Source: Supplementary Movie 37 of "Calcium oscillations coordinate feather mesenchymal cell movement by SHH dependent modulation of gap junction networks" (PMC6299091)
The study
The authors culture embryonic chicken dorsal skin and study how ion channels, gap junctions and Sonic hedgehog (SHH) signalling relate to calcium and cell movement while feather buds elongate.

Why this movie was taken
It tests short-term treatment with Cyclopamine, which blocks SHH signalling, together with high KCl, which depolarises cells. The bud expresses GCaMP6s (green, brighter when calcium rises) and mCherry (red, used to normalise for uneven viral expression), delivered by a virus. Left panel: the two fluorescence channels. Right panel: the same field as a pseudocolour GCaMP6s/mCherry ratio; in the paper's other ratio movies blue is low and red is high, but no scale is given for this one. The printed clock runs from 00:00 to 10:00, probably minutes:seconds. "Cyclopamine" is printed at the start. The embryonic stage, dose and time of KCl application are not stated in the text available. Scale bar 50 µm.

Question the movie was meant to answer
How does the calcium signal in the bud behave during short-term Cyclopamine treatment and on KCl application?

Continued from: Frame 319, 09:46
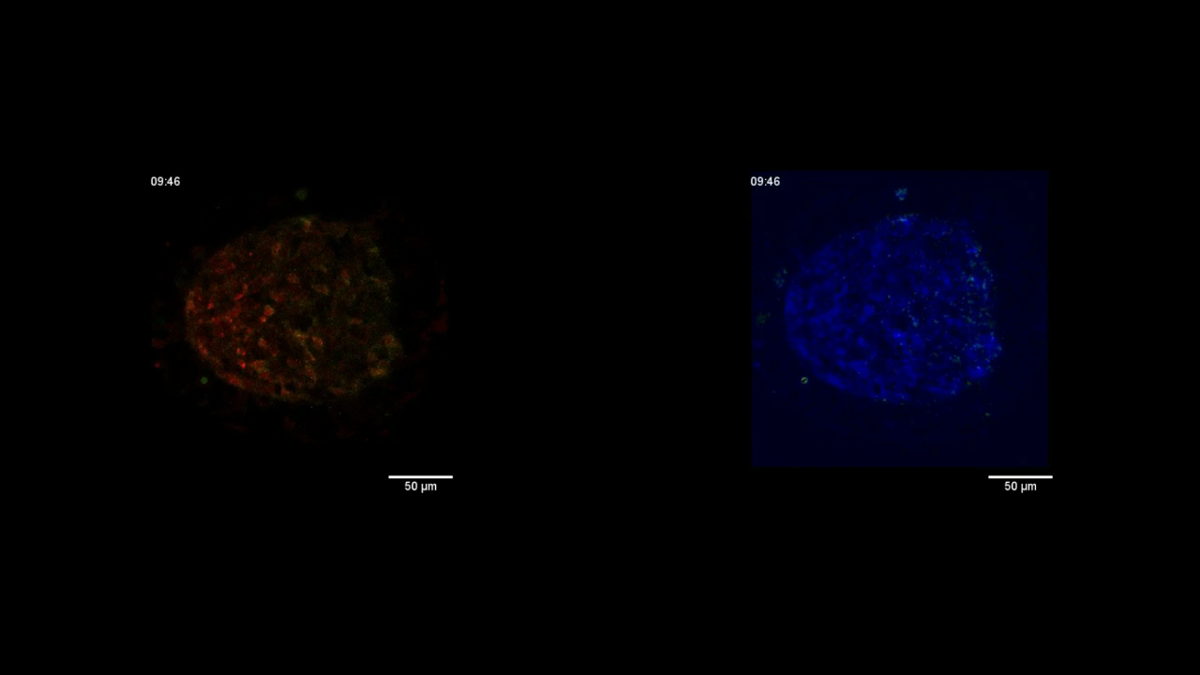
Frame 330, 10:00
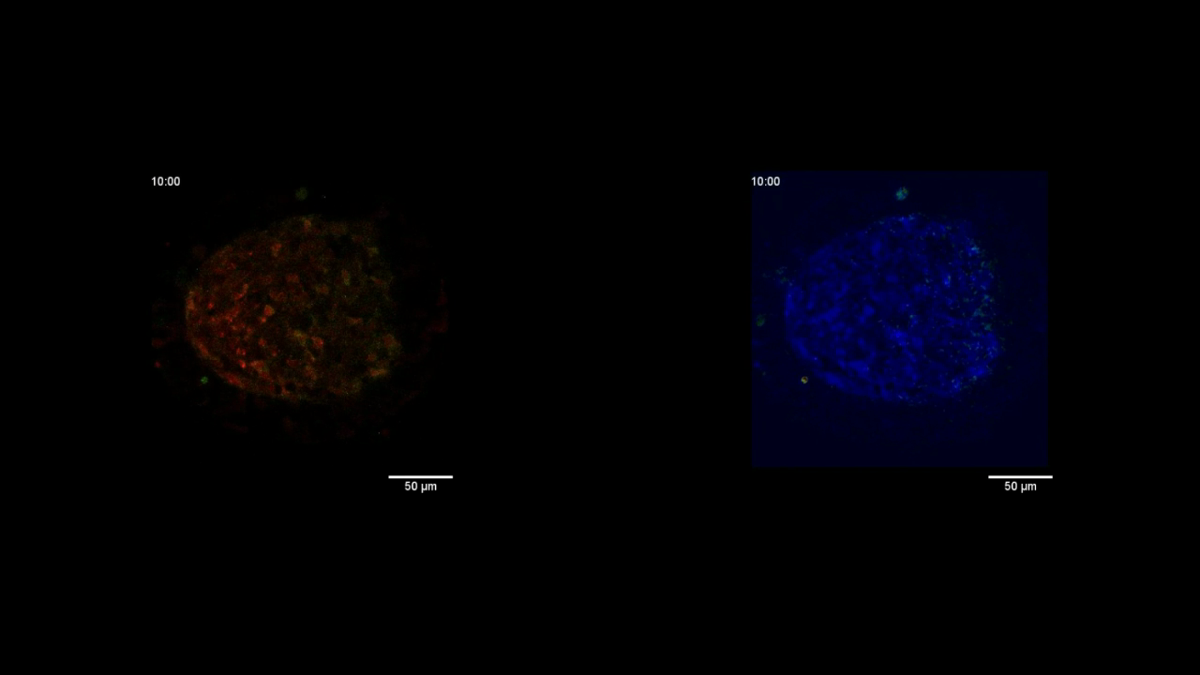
The bud mesenchyme has nearly settled at low calcium, and little changes before the recording ends. The weakly mCherry-expressing edge keeps only scattered points that shift from moment to moment, without building into cells or a wave. GCaMP6s at the edge and in the middle ends about 25–30% above its level before KCl, and the rounded far end has returned fully. A small raised spot in the middle of the bud, the remnant of the slowly recovering central cell, persists to about 09:57 and is faint by 10:00; relative to mCherry, that cell's GCaMP6s is still about double its value before KCl. Another spot nearer the edge appears around 09:54, but it is too small and brief to call renewed signalling.

Outside the bud, the small round cell beyond the lower flank stays high and a cell above the bud fills out slightly, still independently.

Overall, under short-term cyclopamine the bud was mostly quiet, then showed a slow, graded and reversible calcium rise after KCl, which fell after the KCl label vanished. Cyclopamine did not abolish the response within this time. In the same study nifedipine strongly reduces the KCl response of similar buds, so voltage-gated entry is the likely source, though it was not blocked here. An untreated bud in that study responds sooner, but a comparison of single buds cannot show that cyclopamine caused the delay.

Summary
Feather bud mesenchyme keeps resting calcium low by balancing entry against export. Depolarisation should tip this balance if voltage-gated calcium channels are available. Under cyclopamine the bud stayed mostly quiet from 00:00, apart from a probable single-cell transient at about 01:26, while the tissue was also moving through focus. The KCl label appeared at 03:03, but calcium rose only from about 04:30. GCaMP6s rose through most of the bud nearly together, reaching half of its peak at about 05:50–06:00 from the weakly mCherry-expressing edge to the middle and beyond. The ratio made this look like an inward spread, because the same rise becomes visible later where mCherry is strong. No front travelled, which fits shared depolarisation better than a cell-to-cell wave. The rise was graded: about sevenfold at the edge, four- to fivefold in the middle and only twofold at the rounded far end, which peaked first, near 06:18. The rest peaked at about 06:45–06:55 and had lost half of its rise by about 08:00. By 10:00 GCaMP6s was within about 30% of its starting level. The KCl label had vanished at 06:04, so repolarisation during washout, with calcium export and perhaps channel inactivation, probably explains the fall.

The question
The movie answers this partly. It shows clearly that, during short-term cyclopamine alone, the bud has low calcium with no coordinated activity (00:00–03:00), and that it still responds strongly but slowly and reversibly to KCl (05:22, 06:26, decline at 07:55, near baseline at 10:00). Cyclopamine therefore did not abolish the response within minutes. The initial quiet need not be caused by it: an untreated H&H 35 bud in the same study is just as quiet before KCl. That bud's GCaMP6s rose five- to sixfold, so peak size here is not obviously reduced over most of the bud. The source was not tested here, but with nifedipine in the same study GCaMP6s rose by less than 70%, which makes voltage-gated entry likely. There is no evidence in this movie that SHH signalling was actually blocked, and each comparison is with a single bud.

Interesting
First, the response is graded along the bud. The gradient is present in GCaMP6s itself, and the end with most mCherry, where the linked sensor should also be abundant, rises least. I am fairly sure it is not just a ratio effect, though depth and focus could contribute. A bud given SAG in the same study shows a similar gradient, so cyclopamine need not cause it, and younger buds there respond to KCl mainly in posterior mesenchyme. Mapping calcium channels against the bud axis would test whether this is the same polarity.

Second, the response is slow. Half of the rise took nearly three minutes after the KCl label, against about 110 seconds in the untreated bud and 105 in the SAG bud. Cyclopamine may slow channel recruitment or coupling, but slower perfusion would look the same. I am confident of the timing, not of the cause; a perfusion dye with a voltage reporter and replicate buds would separate them.

Third, two neighbouring cells outside the bud fired in the same order at about 01:35 and 04:18, a few seconds apart, the second time followed weakly by a third. Signals may pass between neighbours even with cyclopamine present, by gap junctions or a released messenger. I am fairly sure of the order, less of the route; carbenoxolone and dye-coupling tests would distinguish these.

